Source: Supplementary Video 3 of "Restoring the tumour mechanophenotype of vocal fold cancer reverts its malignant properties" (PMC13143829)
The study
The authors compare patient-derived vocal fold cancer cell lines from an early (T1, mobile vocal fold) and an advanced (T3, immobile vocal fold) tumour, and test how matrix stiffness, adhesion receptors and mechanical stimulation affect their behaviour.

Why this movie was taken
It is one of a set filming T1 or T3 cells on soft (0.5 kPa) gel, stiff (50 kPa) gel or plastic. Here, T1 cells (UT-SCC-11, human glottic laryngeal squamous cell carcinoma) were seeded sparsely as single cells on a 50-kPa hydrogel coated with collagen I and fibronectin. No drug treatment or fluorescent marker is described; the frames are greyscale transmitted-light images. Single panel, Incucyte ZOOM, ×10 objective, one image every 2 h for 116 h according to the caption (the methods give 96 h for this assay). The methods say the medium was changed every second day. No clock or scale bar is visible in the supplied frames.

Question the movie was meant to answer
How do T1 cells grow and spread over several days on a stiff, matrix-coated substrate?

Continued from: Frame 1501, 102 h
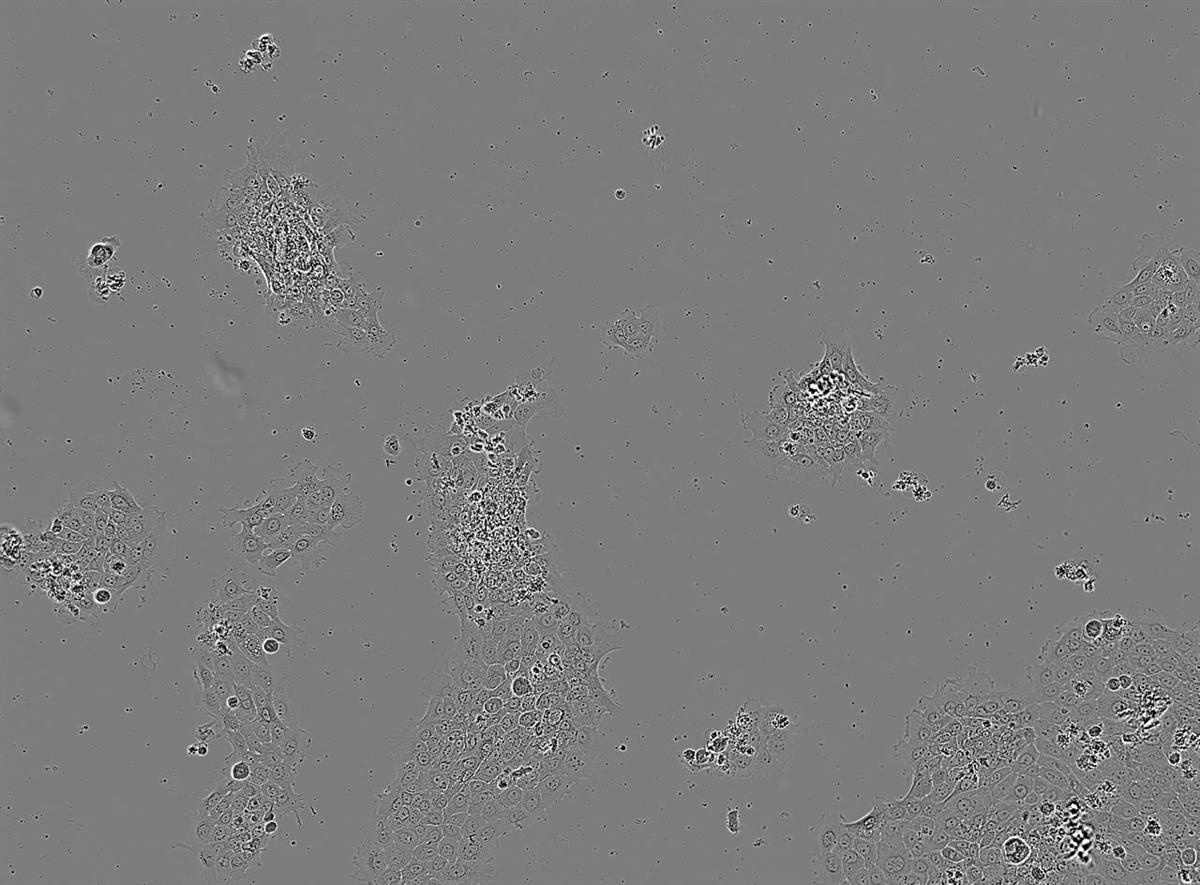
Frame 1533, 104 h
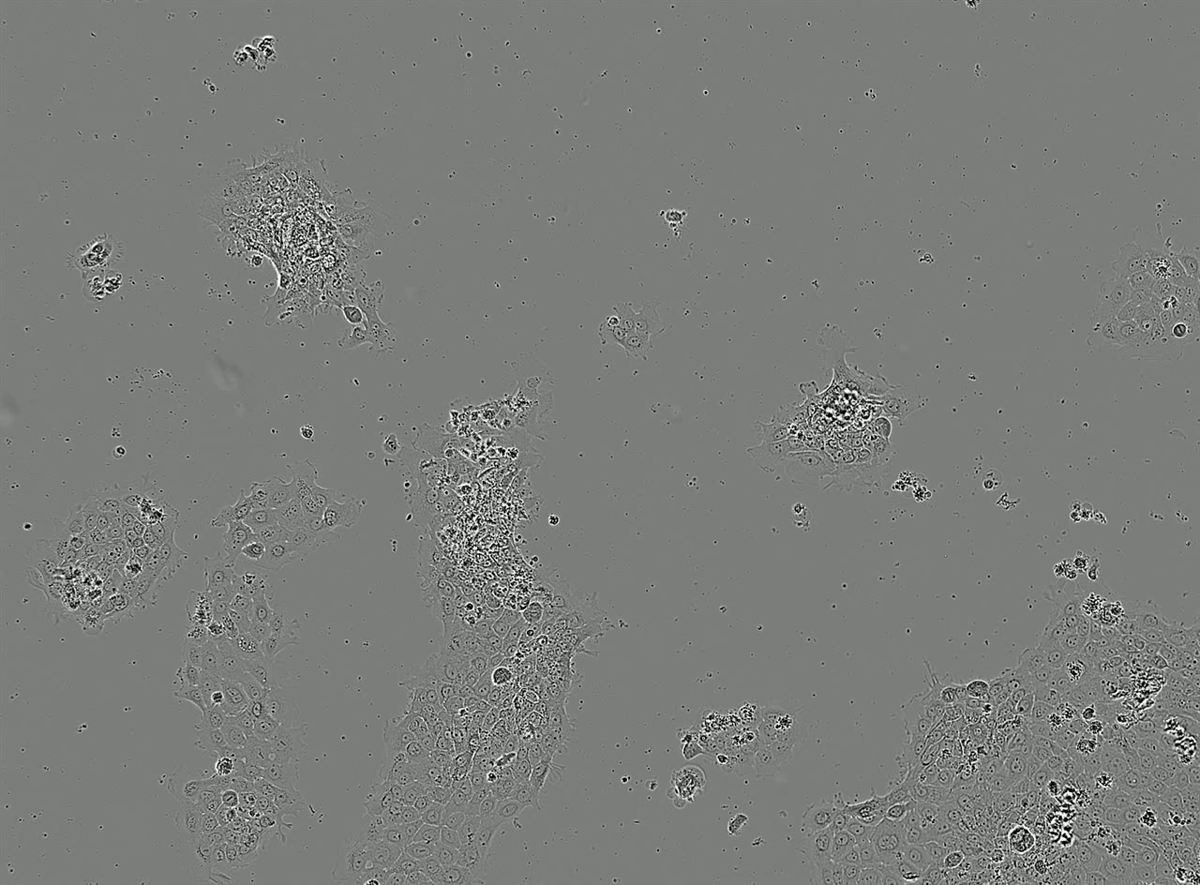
The T1 column now shifts as a cohesive sheet away from its torn flank, as expected if pull from the opposite side prevails after the link to the arm fails. The concave edge reported at 102 h has collapsed: its lower anchor has let go, leaving short fibres, and nearby cells move inward with the margin, while the opposite upper flank spreads a lamella. Retraction is therefore collective, not merely loss of lamella.

Spreading and contraction still coexist among the islands. The far-left island becomes round with a lamella around much of its rim, whereas the lower far-corner colony replaces broad lamellae with a tauter edge and drawn-out cells. The lower-left chain narrows at a waist, perhaps an early break. In the flat island joined to the former spheroid, a cell swells into a sharply bounded spindle crossed by a bar, probably a metaphase.

A new rounded cell in the far-right island is consistent with mitosis but not proof. One round cell in the column persists, shifting with its neighbours. The large refractile ball beside the detached arm probably drifted in or was shed.

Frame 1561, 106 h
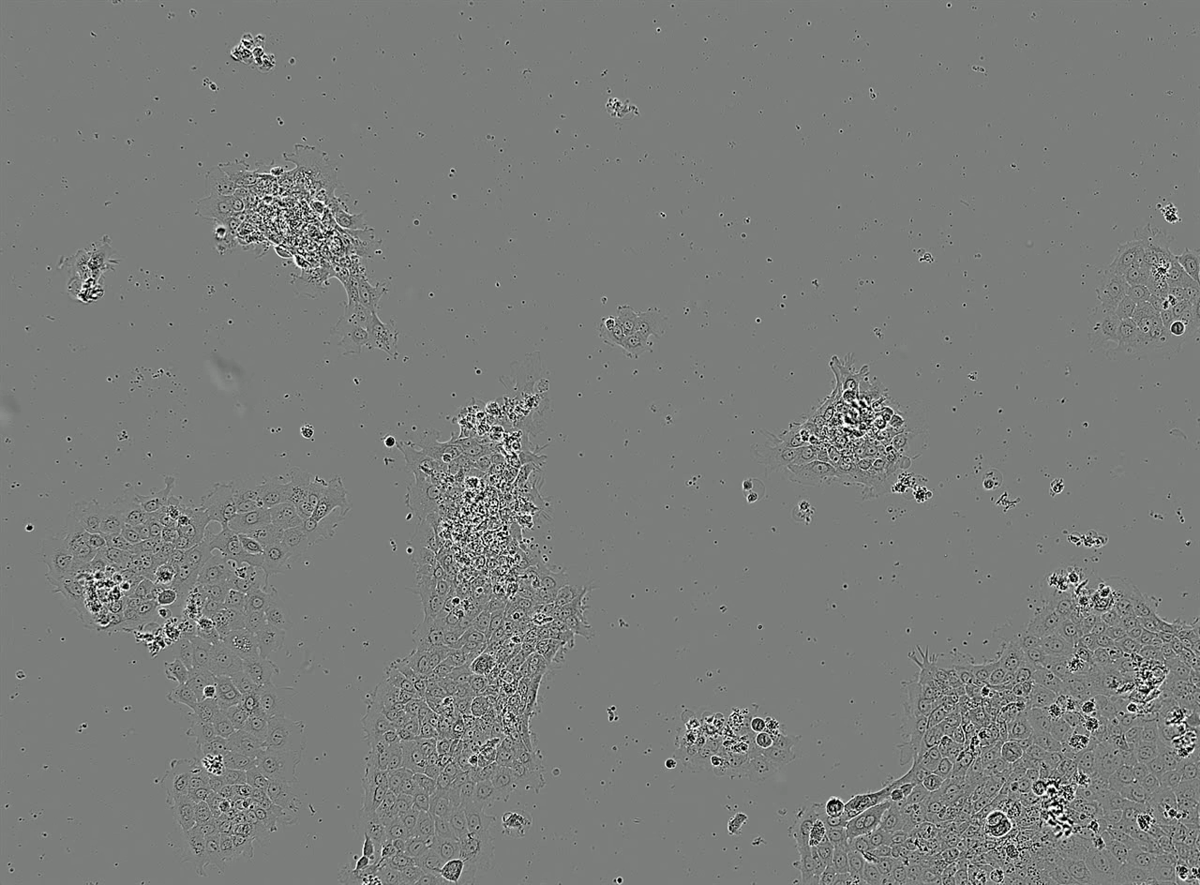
The far-left T1 island now fuses with the lower-left chain, and the flat island beside the column joins both, so capture is still coarsening the population after four days. Both gaps close within 2 h. The far-left island's outer, spiky margin pulls in while cells on each side of the contacts spread into them, as expected if new cadherin junctions form and traction turns toward the neighbours. The chain's waist fills rather than parting, so the break suggested at 104 h did not follow.

The column keeps shifting away from its spiked flank. That flank draws back into a tauter edge while the opposite lower margin advances, and a large round cell is displaced with the sheet, supporting collective movement.

In the detached arm, two equal round cells now stand together. Each seems to hold a central bar, which favours two cells in metaphase over a finished pair of daughters. Its cells therefore stay viable after the tear. The round cell in the far-right island persists, which allows slow mitosis but does not prove it. The large refractile ball beside the arm is gone, confirming that it was loose or weakly attached.

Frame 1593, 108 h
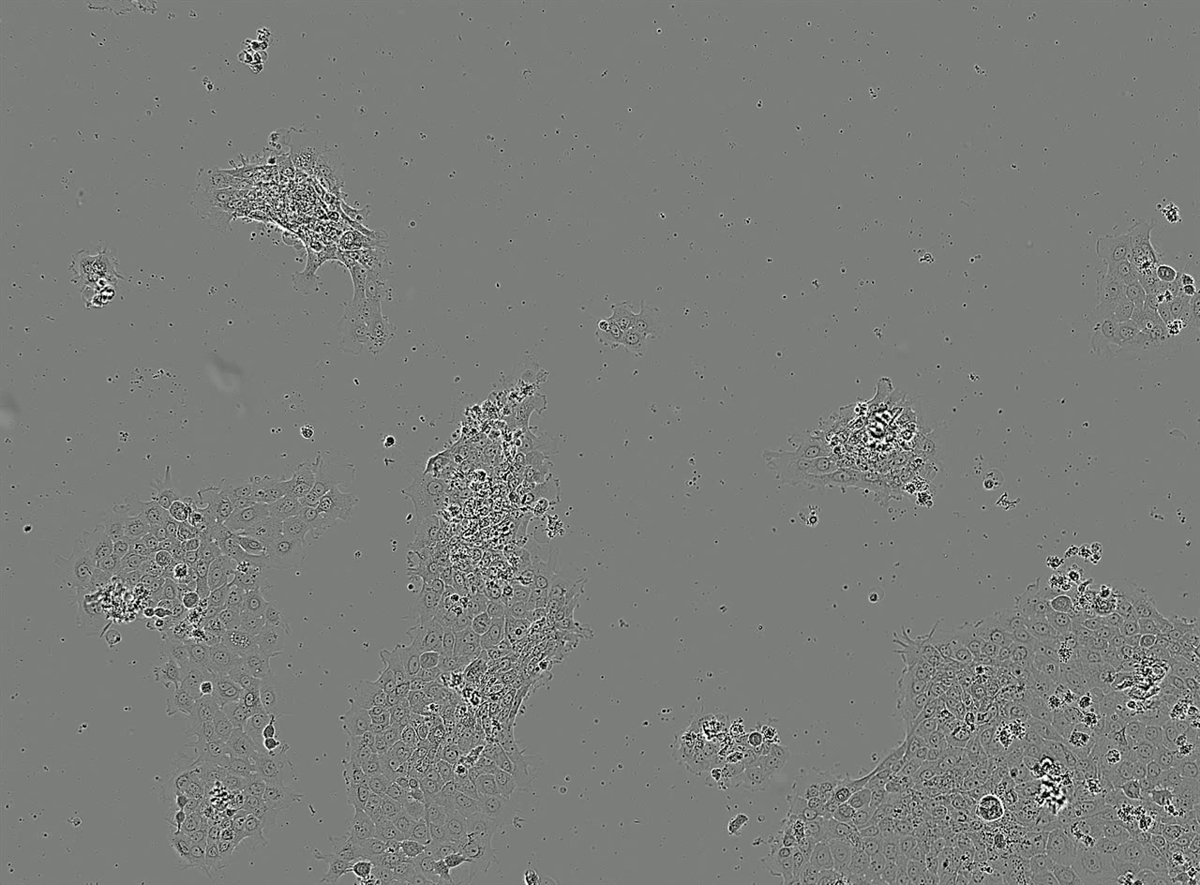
The far-corner T1 colony advances as a cohesive sheet on two fronts. Refractile piles on its surface shift with the underlying cells toward open matrix, its spiked corner moves outward, and its lower arm widens. The taut, drawn-out cells bordering that arm flatten into the sheet, as expected if new integrin adhesions take the load from a few stretched cells. The edge still bows inward between them, so tension persists.

The pointed island above it also moves: its piled core shifts toward a broadening lamella while its opposite corner stays anchored, stretching that side. Conversely, the piled-up island above the lower-left chain, which descends from the collapsed spheroid, draws in along its underside, leaving taut arches between remaining anchors. The column's lower part continues its earlier drift.

Only one of the paired round cells in the arm torn from the column remains distinct, leaving division unresolved. The far-right island's persistent round cell is replaced by a lobed refractile cluster, making death or shedding as plausible as mitosis. New round cells elsewhere, notably in the merged chain, suggest continuing division.

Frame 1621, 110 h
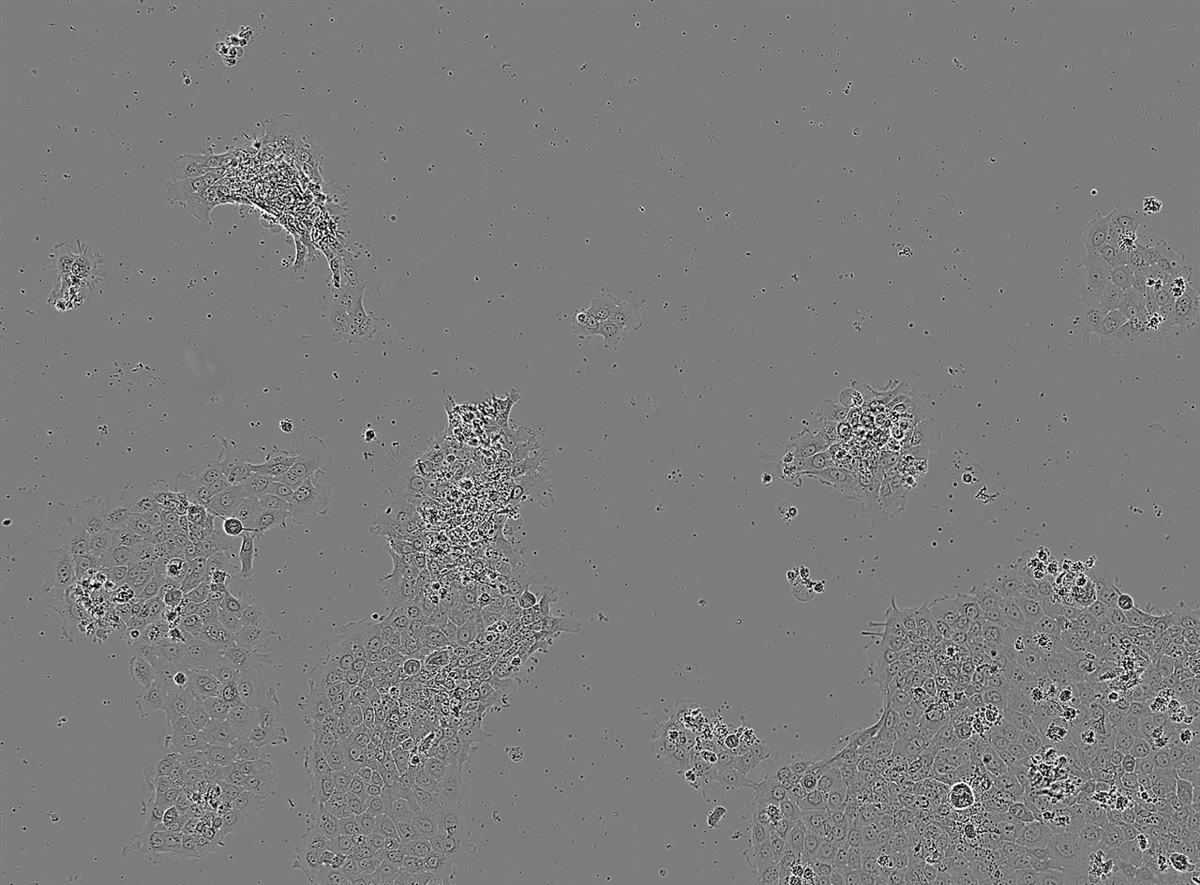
The T1 column contracts at one end while advancing at the other. Its pointed upper tip pulls down to a blunt end slung between two horn-like anchors, with concave edges between them, as expected when actomyosin tension releases the weakest adhesions. Its lower half moves as an intact sheet toward the lower-left chain, shrinking the gap between them while isolated debris keeps its spacing.

Within that chain, a notch opens beneath the upper lobe. A large round cell there hangs on thin, taut strands to neighbours on both sides, beside a newly elongated cell. A bar crosses its middle, as expected of a metaphase plate, so it is probably dividing while still tethered, which may weaken the sheet locally.

The piled-up island above draws its middle leg in and deepens its arch, while its flat tail stays anchored. The pointed island does the opposite: its core opens into distinguishable cells and its stretched corner shortens, so relaxation follows strain. The arm torn from the column at 102 h, still carrying refractile piles, now touches the far-corner colony through a thin lamella, so torn-off cells are being captured by a new neighbour.

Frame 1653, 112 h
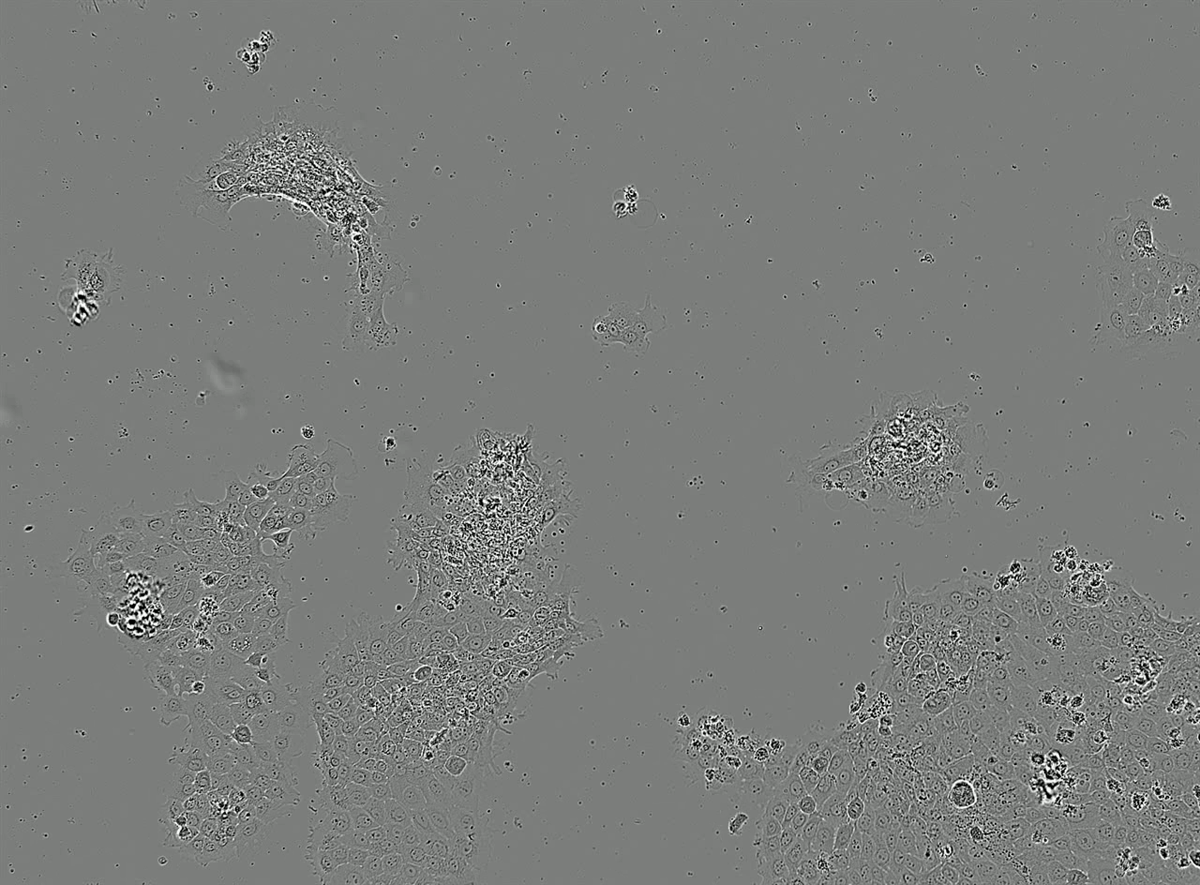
The tethered round T1 cell in the lower-left chain is replaced within 2 h by flattened, nucleated cells that fill its notch, so the sheet heals instead of parting. This fits completed mitosis followed by respreading, though daughters cannot be assigned. The elongated cell beside it shortens and draws back to the sheet, leaving a small concave gap.

At the column's upper end, both horn-like anchors pull in and the tip retracts further, measured against the debris because the whole field shifted. Sustained actomyosin tension probably overcame those last adhesions. The lower column keeps nearing the chain, without clear contact.

The far-corner colony's lower arm advances, carrying its large round cell, and flat cells now run without a gap from it to the arm torn off the column, supporting capture. The pointed island again pushes its lamella away from a fixed corner, so its earlier relaxation was brief. In the piled-up island above, the middle leg shortens, while a swollen round cell near one end may be entering mitosis. Several loose clusters vanish or relocate, consistent with shed cells drifting.

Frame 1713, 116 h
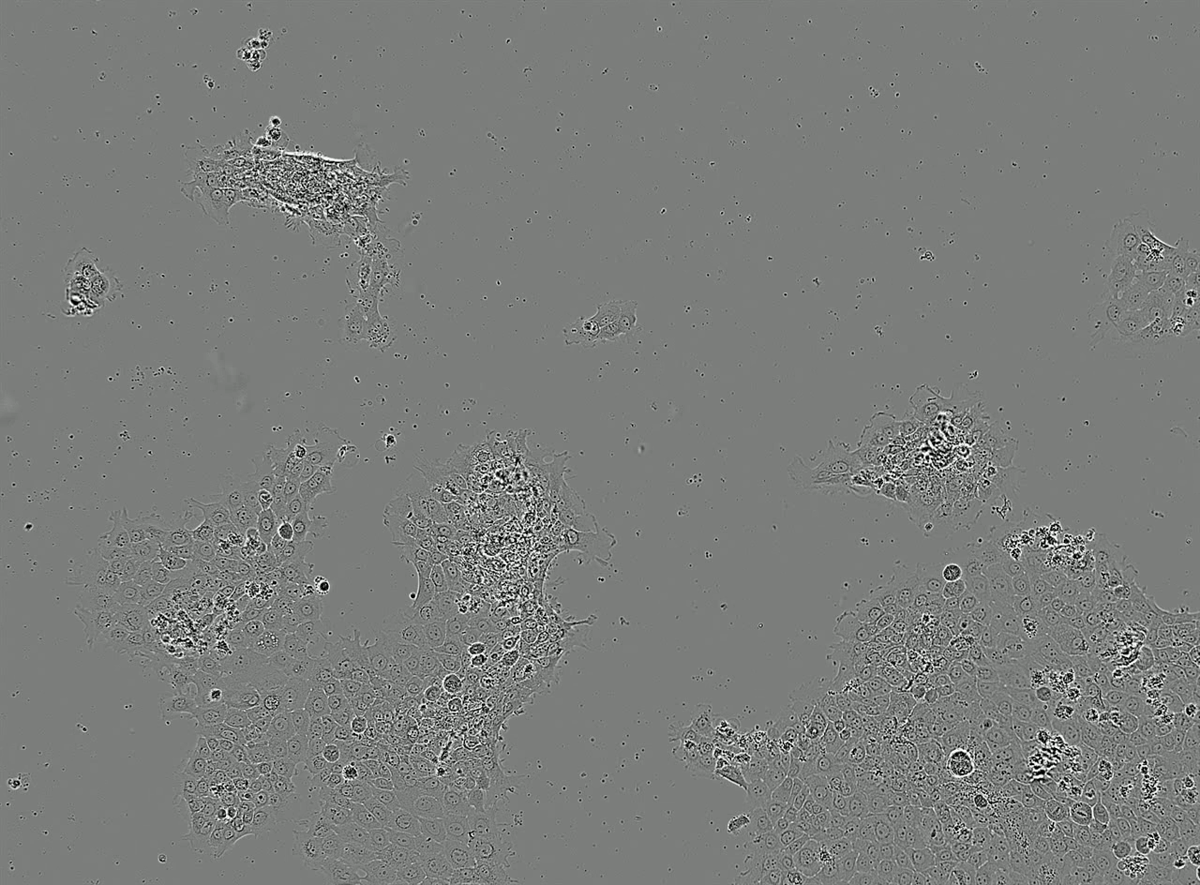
The T1 column and the lower-left chain now fuse, completing their slow approach. Their facing margins meet by about 114 h, and by 116 h flat cells fill most of the lower gap, leaving an open cleft above. New cadherin junctions probably spread along the contact. The column's far flank meanwhile bows inward between drawn-out anchors, so tension persists as the sheet grows.

The piled-up island reverses its edges: its underside arch fills, while its upper margin pulls into a straight, taut edge. Contractile load has probably shifted to that side after adhesions there failed.

The far-corner colony replaces its spiked corner with an advancing lamella and fills its notch. It nearly reaches the pointed island, which moves toward it from a still-fixed corner. A new round cell at its margin may be in mitosis; its large round cell persists throughout, arguing against ordinary mitosis there. After 116 h, the stiff matrix thus carries growing but still contractile cohesive sheets rather than dispersed single cells.

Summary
T1 cells are epithelial carcinoma cells whose behaviour here reflects a contest between grip on matrix, probably through integrins, and contraction shared across cell junctions, probably cadherin-based. At 0 h most are single or in small groups, many already flattened. By 16 h they have gathered into islands, and compaction and losses from the field shrink the covered area from about 26% to a low near 18% at about 49–57 h. Islands meanwhile chain together, straighten, snap and recapture neighbours. Cover then climbs to about 43% by the end, as islands fill with cells, spread and receive neighbours from outside. A chain collapses into a ball at 55 h; a similar ball, probably the same, respreads into a sheet at 79 h. That sheet collapses into a band by 83 h and a spheroid by 85 h, then respreads from 89 h and opens into a sheet by 102 h. Division is supported by bars resembling metaphase plates (88, 89 and 110 h) and by one round pair (89 h) that flattens into two small neighbours (92 h). Colonies fuse at 98, 106 and 114–116 h, and the arm torn from the column at 102 h is captured by another colony by 112 h. At 116 h two large cohesive sheets dominate, still edged by taut, concave margins, with open matrix between them.

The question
T1 cells on the stiff matrix grow mainly as cohesive colonies, first by gathering and later by division, spreading and fusion. The 0 and 77 h frames show dispersed cells replaced by compact islands and a column; the 104 and 116 h frames show broad, many-celled sheets. Growth is delayed and uneven: cover falls for about two days, then more than doubles, and over half the field stays bare. The movie answers the question partly, because colonies enter and leave the field, so cover is not a growth rate. In the companion movies, T1 cells on soft gel stay mostly rounded, those on coated plastic spread steadily without the early fall (about 18% to 68% cover), and T3 cells on the same stiff gel end mainly as compact clusters rather than broad sheets. This fits stiffness favouring spreading, but each is a single field, and plastic differs from gel in more than stiffness.

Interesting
First, a collapsed sheet survives as a spheroid and respreads (83–104 h), resembling reversible tissue dewetting. The sequence is clear; the cause, adhesion failing under actomyosin tension, is probable. Blebbistatin, integrin blocking and traction microscopy would test it.

Second, cells gather early while open matrix remains, and islands sometimes approach before contact. This could mean attraction through soluble or matrix-borne cues, or chance collision followed by adhesion. One island crawled away from the column, so I am unsure. Tracking against simulated random encounters, plus E-cadherin blocking, would separate these.

Third, refractile cells pile up on crowded colonies, and a large round cell persists in the far-corner sheet from at least 98 h to 116 h. Piles could be extruded, dying or living cells; some probably held shed cells, since a clump vanished at 94 h. The large cell is packed with lobed, granular contents and shows no metaphase bar, so ordinary mitosis is unlikely. It could be vacuolated, polyploid, dying or a cell-in-cell structure; entosis occurs in epithelial cancers, can follow loss of matrix attachment, and sometimes leaves the inner cell alive [PMC7563411]. I am unsure. Caspase, viability, DNA and membrane dyes with confocal imaging would tell.

